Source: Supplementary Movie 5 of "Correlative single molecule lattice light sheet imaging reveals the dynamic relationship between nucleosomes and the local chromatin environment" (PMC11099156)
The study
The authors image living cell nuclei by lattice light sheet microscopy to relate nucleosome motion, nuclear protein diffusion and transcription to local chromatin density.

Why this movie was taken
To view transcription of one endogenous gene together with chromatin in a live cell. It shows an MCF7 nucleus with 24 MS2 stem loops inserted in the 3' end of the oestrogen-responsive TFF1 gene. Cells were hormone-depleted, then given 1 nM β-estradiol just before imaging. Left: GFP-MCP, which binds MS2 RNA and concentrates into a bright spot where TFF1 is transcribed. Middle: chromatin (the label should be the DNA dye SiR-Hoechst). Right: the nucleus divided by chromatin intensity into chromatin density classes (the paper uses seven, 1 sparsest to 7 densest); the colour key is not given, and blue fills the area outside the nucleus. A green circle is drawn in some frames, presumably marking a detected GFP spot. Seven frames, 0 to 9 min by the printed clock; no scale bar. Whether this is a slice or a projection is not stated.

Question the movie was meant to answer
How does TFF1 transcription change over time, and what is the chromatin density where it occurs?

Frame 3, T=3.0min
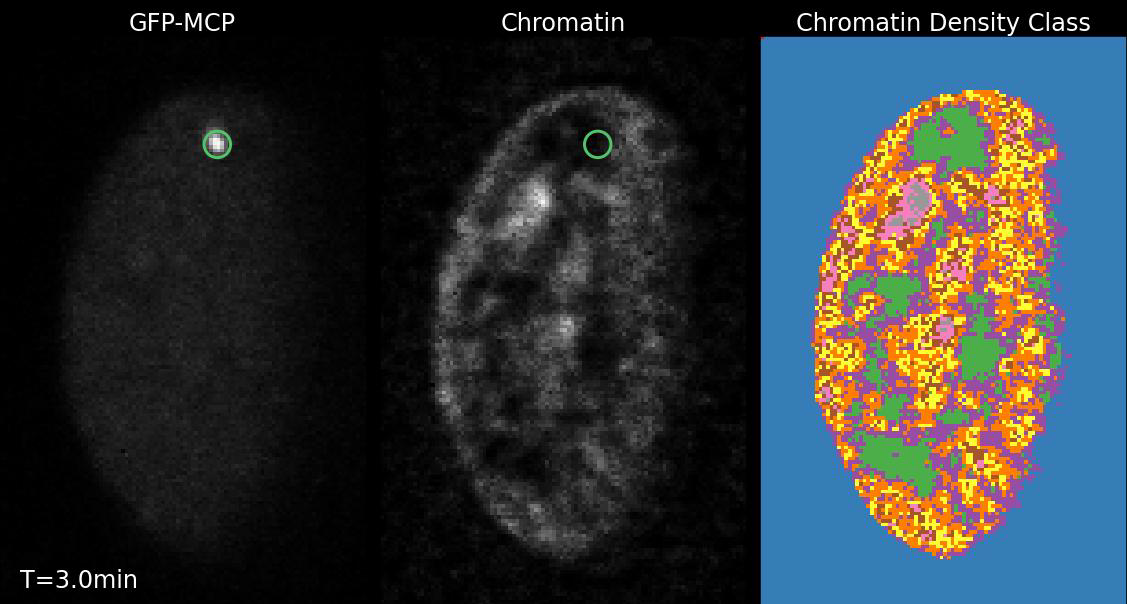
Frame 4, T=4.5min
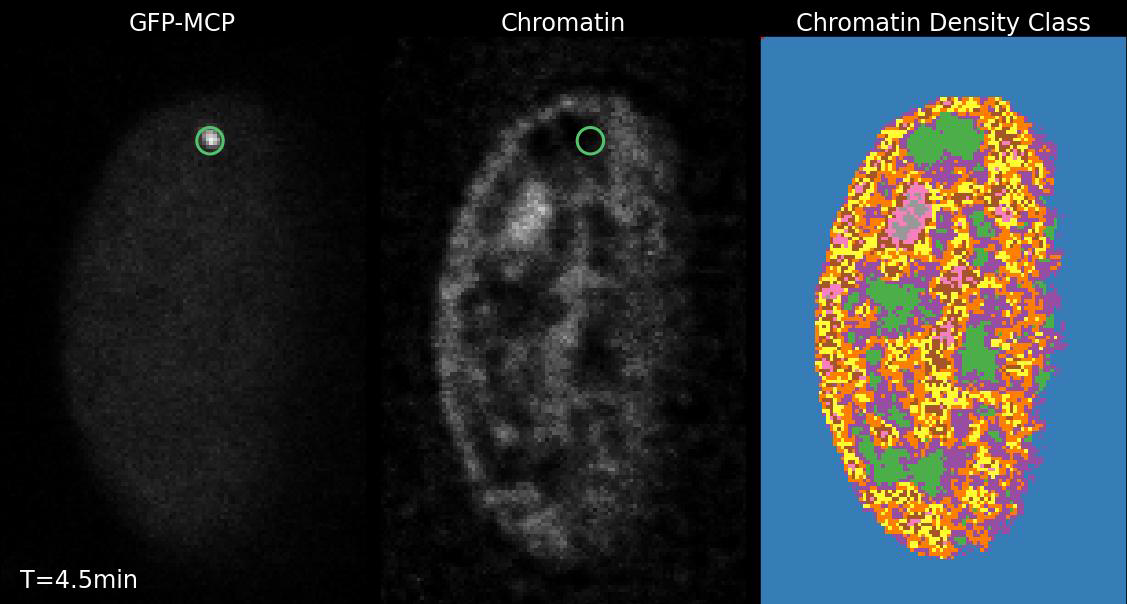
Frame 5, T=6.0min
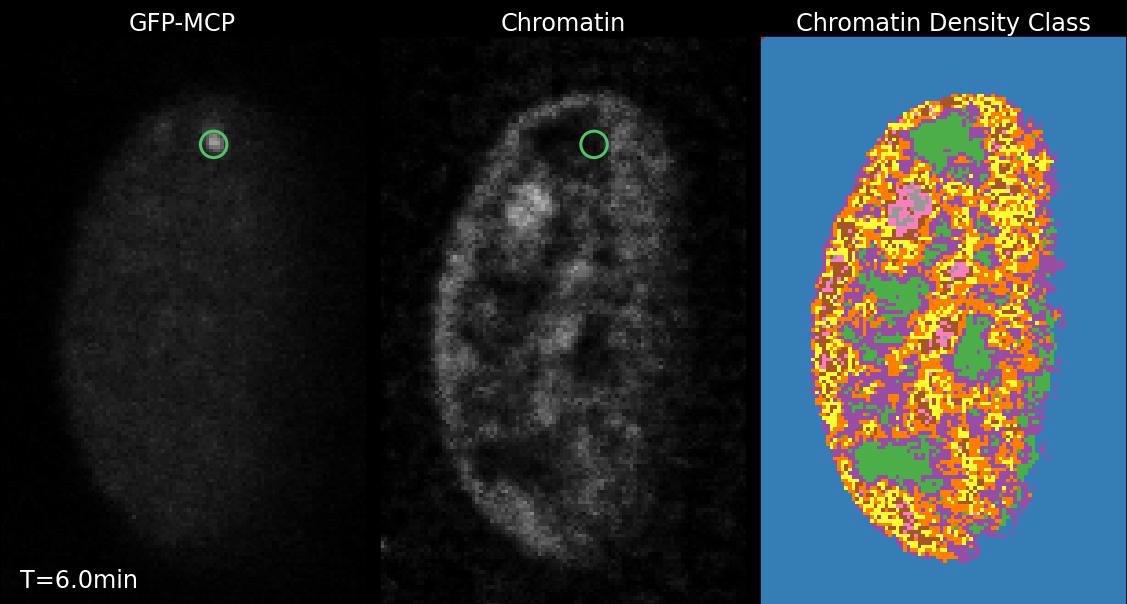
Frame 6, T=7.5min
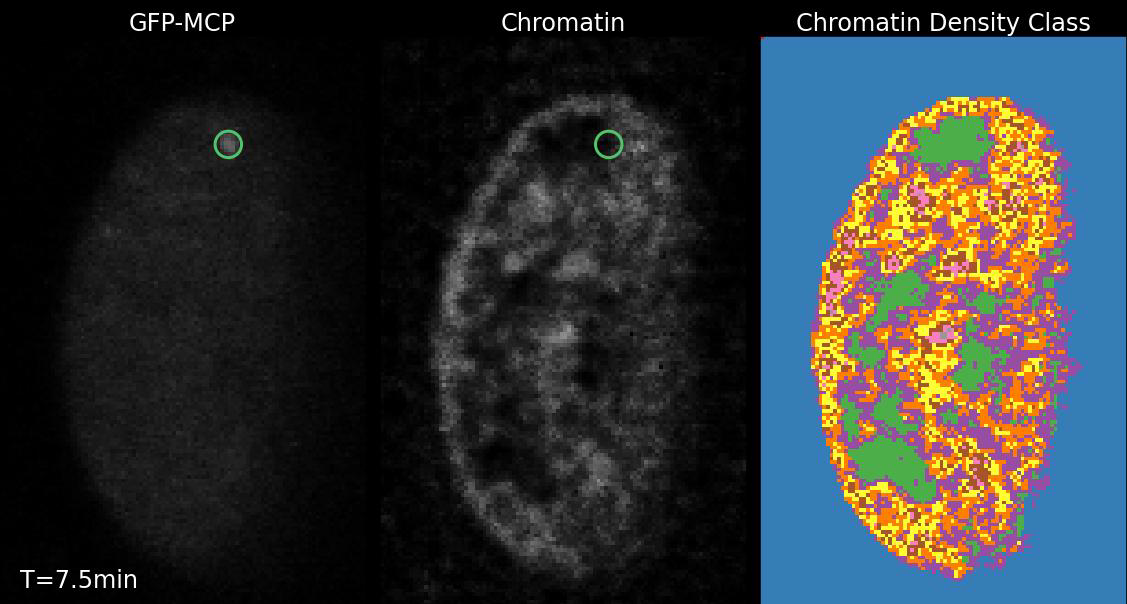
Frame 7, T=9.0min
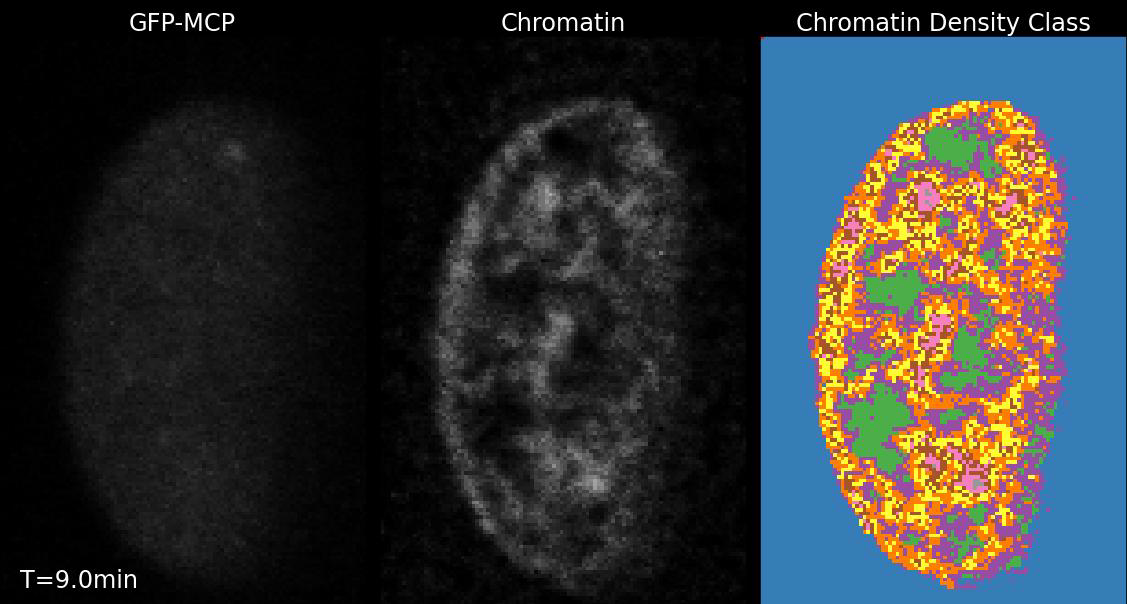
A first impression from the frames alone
TFF1 output falls before its surroundings become denser. Seen: the GFP-MCP focus slips slightly at 4.5 min, when it lies almost wholly in the sparsest class. It loses most of its brightness by 7.5 min while still at the border of that class, and only at 9 min lies mostly in middle classes. The diffuse GFP-MCP pool hardly changes, so bleaching is not the cause. Inference: local compaction did not start this shut-off; sparse chromatin may permit transcription without sustaining it, and denser surroundings may follow the end of a burst. MS2 loops in the 3' end report initiation late, so the true lead of the shut-off over compaction could be longer than it appears.

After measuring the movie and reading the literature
TFF1 burst fades while in sparse chromatin
In one burst in one cell, the RNA spot of an oestrogen-switched gene starts to fade while it still lies in DNA-poor chromatin, but the later denser surroundings coincide with the spot shifting and the displayed view of the nucleus changing, so the movie cannot show that chromatin becomes denser after the gene stops.

What could not be tested comes first. Whether chromatin becomes denser after a TFF1 burst needs many aligned endings and 3D density at a tagged locus. Here there is one burst, one cell and seven frames, and no other movie opened shows this gene. The only order test available, brightness against class, is not significant (rho -0.39, p=0.38, n=7).

TFF1 bursts last minutes; the mean in the same cell system is 13.8 min. This movie appears to catch the later part of one. The GFP-MCP focus has amplitude 203 at 4.5 min, 133 at 6.0, 80 at 7.5 and 36 at 9.0, while diffuse GFP falls only 4%. Bleaching is therefore unlikely. The spot is display-saturated until 3 min, hiding the true onset.

The reader described the surroundings correctly. At the ring, 97% of pixels are in the sparsest class at 4.5 min, 71% at 6.0 and 41% at 7.5; at 9.0 it is 25%. The first clear drop happens while chromatin sections match well (0.85-0.86). So, in this one burst, no substantial visible compaction preceded the drop, although class did rise slightly in the same interval.

The second half, denser surroundings afterwards, is weak. By class, the bright spot at 0 min lay in chromatin about as dense as at 7.5 min. One native pixel of shift can change the class by more than one unit. Between 6.0 and 7.5 min the spot moved about two native pixels to a site that was already denser, while its old site stayed sparse, though registration there is only 0.73. And the displayed nucleus itself changed at 7.5 and 9 min: correlation with 6.0 min falls to 0.73 and 0.60, and a bright mass dims. In Movie 1 a 268 nm step gives comparable drops, but so does time alone.

Some measurements favour the reader. Chromatin grey level at the spot stays low at 7.5 min and rises only at 9 min (0.38 to 0.93 of the median), and fixed sites also read denser at 9 min. Low-density sites elsewhere rose too, so this is not clearly local. The spot also moved while bright, so movement is not special to the fade.

The source paper reports where bursts begin (classes 1-2, 105 cells) and shows a second burst fading beside a dark pocket, but in what I read does not analyse endings. Histogram equalisation limits density comparisons over time. At NRIP1, bursting does not correlate with granule proximity.

Verdict: a real fade in sparse chromatin, consistent with an ordinary burst ending. Its cause, and any compaction after it, are untested.

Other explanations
1. Section shift or nuclear rotation alone explains fade and class change, 15%. FOR: correlation drops at frames 6-7, the blob dims roughly with the spot; in Movie 1 one labelled 268 nm z-step usually gives 0.74-0.87 and two steps often 0.3-0.5. A stable diffuse pool does not exclude it (inference). AGAINST: the fade starts before the correlation drops, and width does not broaden in frames 5-7. The yardstick is imperfect: Movie 1 falls to 0.64 in 24 s at fixed nominal z. As a contributor to the 9 min class map it is more likely than not (inference).
2. The reader's sequence, shut-off then true local compaction, 12%. FOR: grey level and centre-pixel class stay low at 7.5 min and rise only at 9 min; fixed sites read denser at 9 min. AGAINST: 1 burst; disc class already higher at 7.5 min; a bright spot at 0 min in similar class; one-pixel sensitivity; section change at the same time.
3. Local compaction starts the shut-off, 5%. AGAINST: frames 4-5 are among the sparsest while the spot fades. FOR: the class rises slightly from frame 4 to 5 (1.11 to 1.52) and grey ratio 0.26 to 0.43 in the same interval as the first clear drop; compaction below resolution is not testable.
4. Bleaching and other causes, 8%. Bleaching is opposed by the flat diffuse pool; the power correction in Methods is for chromatin.

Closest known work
Nearest: PMC11099156 (source, opened): same assay, classes at burst start in 105 cells and one fading burst in Fig. 9A. Left as new: a measured fade of one burst in the sparsest class, i.e. the ending, not the start.
PMC12268693 (opened, passages): same TFF1-24xMS2 MCF-7 system; mean E2 burst 13.8 min after 8 h treatment, so fading within minutes is ordinary. No local density in the passages read.
PMC12393356 (preprint, opened): DNA and RNA imaged at oestrogen-induced NRIP1 in MCF7; lower mobility in bursts, no correlation of bursting with proximity to SC35 granules. Mobility and nuclear bodies, not DNA density at burst ends.
PMC10027315 (opened, passages): Keratin-10 MS2 with H2B in mouse skin; local chromatin at the active spot measured; transcription largely precedes global compaction over days. Different scale.
PMC10575952, PMC3966049: search hits, not opened.

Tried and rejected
Bleaching as cause: opposed by the stable pool. Chromatin grey level at the spot: reported because it favours the reader, but not relied on, since the drawn ring may bias frames 1-6. Fixed-site vs moving-spot comparison: favours displacement at frame 6, against displacement alone at frame 7. Class 5-7 pixels near the spot are partly decoding errors at green/purple edges; 11-14% of native samples had large colour residuals. Movie 1 as z yardstick: different nucleus, and it also decorrelates with time. Movie 4's file showed a super-resolution workflow, no use here. Integrated spot intensity: unstable from clipping and ring masking (frame 4: 43,213 between 82,091 and 61,198). Panel alignment: correlation gave a 380 px offset; I used 761-761.5 px from left to class panel, within about half a native pixel.

